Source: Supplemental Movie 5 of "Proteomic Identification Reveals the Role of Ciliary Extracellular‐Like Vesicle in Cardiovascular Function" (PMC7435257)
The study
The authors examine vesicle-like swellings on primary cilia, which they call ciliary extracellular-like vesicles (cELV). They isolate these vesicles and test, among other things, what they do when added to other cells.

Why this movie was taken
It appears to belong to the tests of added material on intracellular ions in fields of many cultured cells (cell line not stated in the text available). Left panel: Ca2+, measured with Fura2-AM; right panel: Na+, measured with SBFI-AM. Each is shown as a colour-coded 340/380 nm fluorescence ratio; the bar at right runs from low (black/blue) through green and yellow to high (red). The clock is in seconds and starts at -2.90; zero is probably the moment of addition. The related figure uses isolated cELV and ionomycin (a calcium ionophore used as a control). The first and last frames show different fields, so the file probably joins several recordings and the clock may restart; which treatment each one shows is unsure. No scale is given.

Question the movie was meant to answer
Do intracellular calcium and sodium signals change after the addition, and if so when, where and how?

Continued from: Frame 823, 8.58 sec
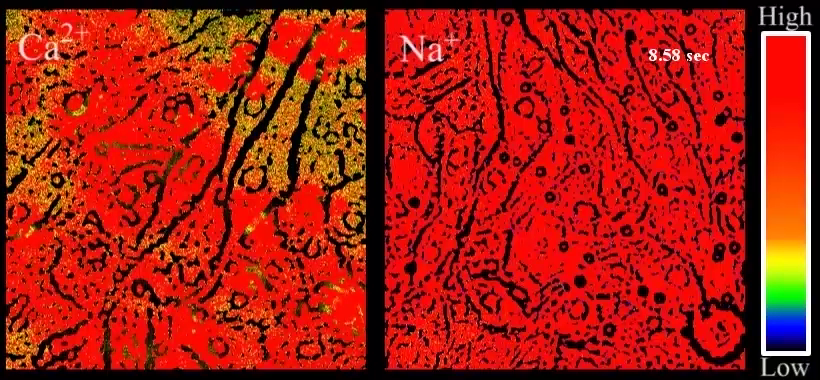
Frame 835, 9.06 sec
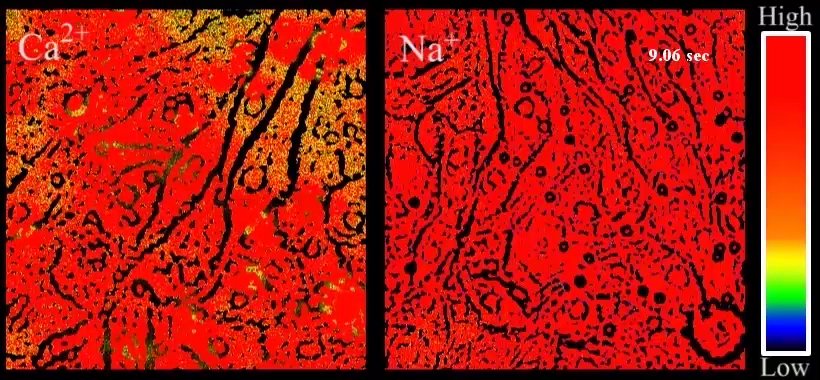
The cells beside the long borders regain part of the Ca2+ signal they had just lost, so clearance there is not a one-way decline. The Fura2 ratio steps up once by 8.66 sec, from lower-middle toward middle values, then barely changes by 9.06 sec. Cells along the top and left edge and the speckled lower centre rise together with it, while patches already at the ceiling cannot show any change. Ionophore entry may briefly have outrun the pumps again, but the shared timing across separated areas makes a shift in illumination, focus or background at least as likely.

My earlier reading of the sharp drop between about 7.6 and 8.5 sec as pumps and mitochondria gaining ground was too firm. The thin lines near the centre stay dim, so they do not clearly follow this rebound.

Na+ remains near the ceiling almost everywhere, with no clear change.

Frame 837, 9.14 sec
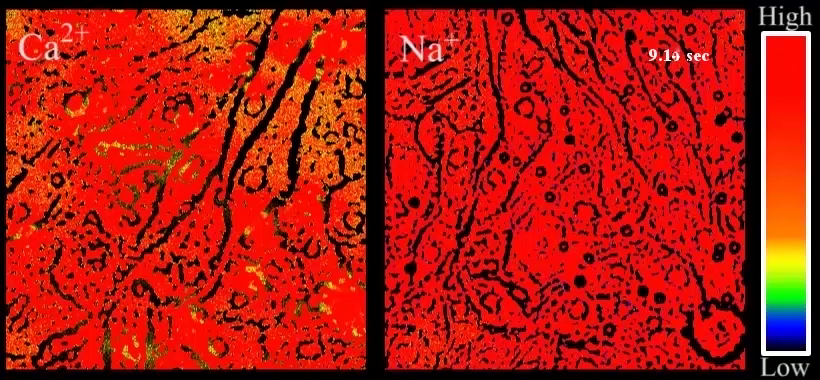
The cells outside the saturated patches gain Ca2+ signal again, extending the rebound that began at 8.66 sec. In one display update, the Fura2 ratio beside the long borders moves from around middle values further up the scale, and cells along the top and left edge rise with them. Two steps in the same direction, about 0.48 sec apart, make single-image flicker less likely. Ionophore entry, or Ca2+ released back from mitochondria, may be outpacing the pumps, but this is a guess.

The thin lines and rings near the centre now brighten a little too, so my note that they do not clearly follow the rebound no longer holds. Their joining distant cells in the same update also strengthens the case for a shared change in focus or background, to which such dim pixels would be especially sensitive.

Na+ shows no clear change and stays near the ceiling, which could hide a further rise.

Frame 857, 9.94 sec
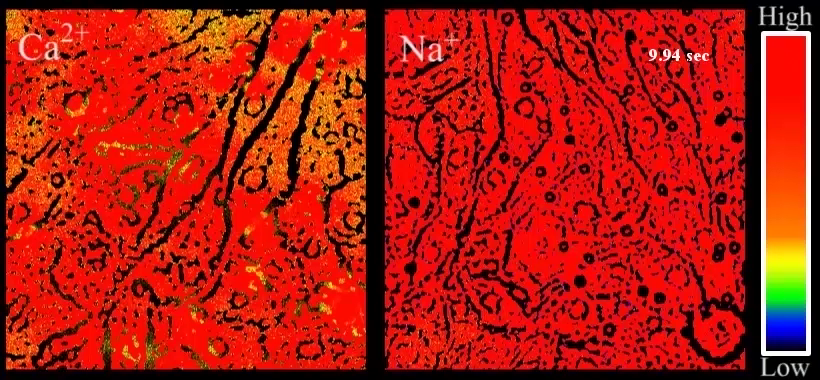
The cells outside the saturated patches give back a little of the Ca2+ signal they had just regained, so the rebound does not become a new sustained rise. The Fura2 ratio beside the long borders eases slightly by about 9.6 sec, as it does along the top and at the left edge, then holds to 9.94 sec. Ca2+ there remains far above rest, and above its low near 8.5 sec. Ionophore entry and removal by pumps and mitochondria are probably close to balance in these cells, with the ratio wandering around a high level. Small shared shifts in focus, illumination or background would look the same.

The thin lines near the centre barely change, so they give little support to a field-wide fall this time. Cells at the ceiling show no recovery, though a modest loss would be hidden.

Na+ stays near the ceiling with no clear change. By contrast, in the first recording both ions were only modestly raised by this time, each at about half of its own peak rise.

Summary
Resting cells keep cytosolic Ca2+ and Na+ low by pumping, so opening any route lets both rush in. In the first recording, titled as the cELV signal, both Fura2 and SBFI ratios are low at -2.90 sec. Na+ steps up by 0.14 sec, peaks at 0.62 sec, then falls, quickly at first. Ca2+ shifts only slightly at 0.14 sec, climbs field-wide from about 0.62 sec, peaks near 1.9 sec, dips at 4.3 sec, regains a little by 5.1 sec and then declines shallowly. At 10.06 sec each ion still keeps about half of its peak rise. Entry or store release therefore probably persists.

In the second recording, titled ionomycin, new cells jump in Ca2+ by 0.10 sec to about a quarter of the scale, and Na+ rises everywhere, most in islands. Both fields reach the upper part of the scale by about 3 sec. Ca2+ then falls where it rose latest, reaching a low near 8.5 sec, and partly rebounds by 9.14 sec. Na+ dips in two areas, lowest near 5 sec, and returns almost to the ceiling. Neither ion recovers by 9.94 sec; ionophore entry probably overwhelms the pumps.

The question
Partly answered. Both signals change after time zero. With cELV, Ca2+ shows a modest, lasting rise across its field (compare -2.90 with 6.62 sec). Na+ peaks earlier and keeps a similar share of its rise, along a smooth gradient highest in the upper field. Ionomycin drives both far higher (5.54 and 9.94 sec), so the dyes had room to report more in the first recording.

How the change arises stays unclear. The display refreshes about every half second and is frozen before time zero, Ca2+ and Na+ come from independent experiments, and ionomycin takes both ratios into a range where the scale barely changes. No vehicle-only or other-vesicle addition appears in this movie. The study's single-cell movie (Supplemental Movie 6) includes ordinary extracellular vesicles, with no comparable Ca2+ rise in the example shown, but one cell does not settle specificity here. No role of cilia is shown.

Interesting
CELV: Na+ peaks about a second before Ca2+, yet both settle at about half of their rise. Vesicles may open a cation route and start longer-lasting Ca2+ entry or release, or fluid addition itself may stimulate mechanosensitive channels. I am fairly confident of the Ca2+ rise, but less of Na+: its smooth gradient ignores presumed borders, and its lower-right corner was already lowest at rest. Test with vehicle addition, Ca2+-free medium, store depletion, and both dyes calibrated in the same cells.

Ionomycin: Na+ rises strongly, though this ionophore carries little of it. Forward Na+/Ca2+ exchange, Ca2+-activated cation channels or membrane leak could admit it. The single-cell movie also shows SBFI rising within about three seconds of ionomycin, so a Na+ response is plausible, but a bulk load this large and fast remains uncertain. Test in Na+-free medium, with exchanger or channel blockers, and in unloaded cells to check for optical artefact.

Ionomycin: cells beside the long borders reach high Ca2+ late and decline first. They may clear Ca2+ better or take up less ionophore, or simply peak lower beneath a ceiling. The later dips and rebounds are shared by separated areas in the same steps, so optical drift is at least as likely as ion movement. Moderately sure of the pattern, unsure of the cause. Test with a lower-affinity dye, calibrated single-cell traces and pump inhibitors.

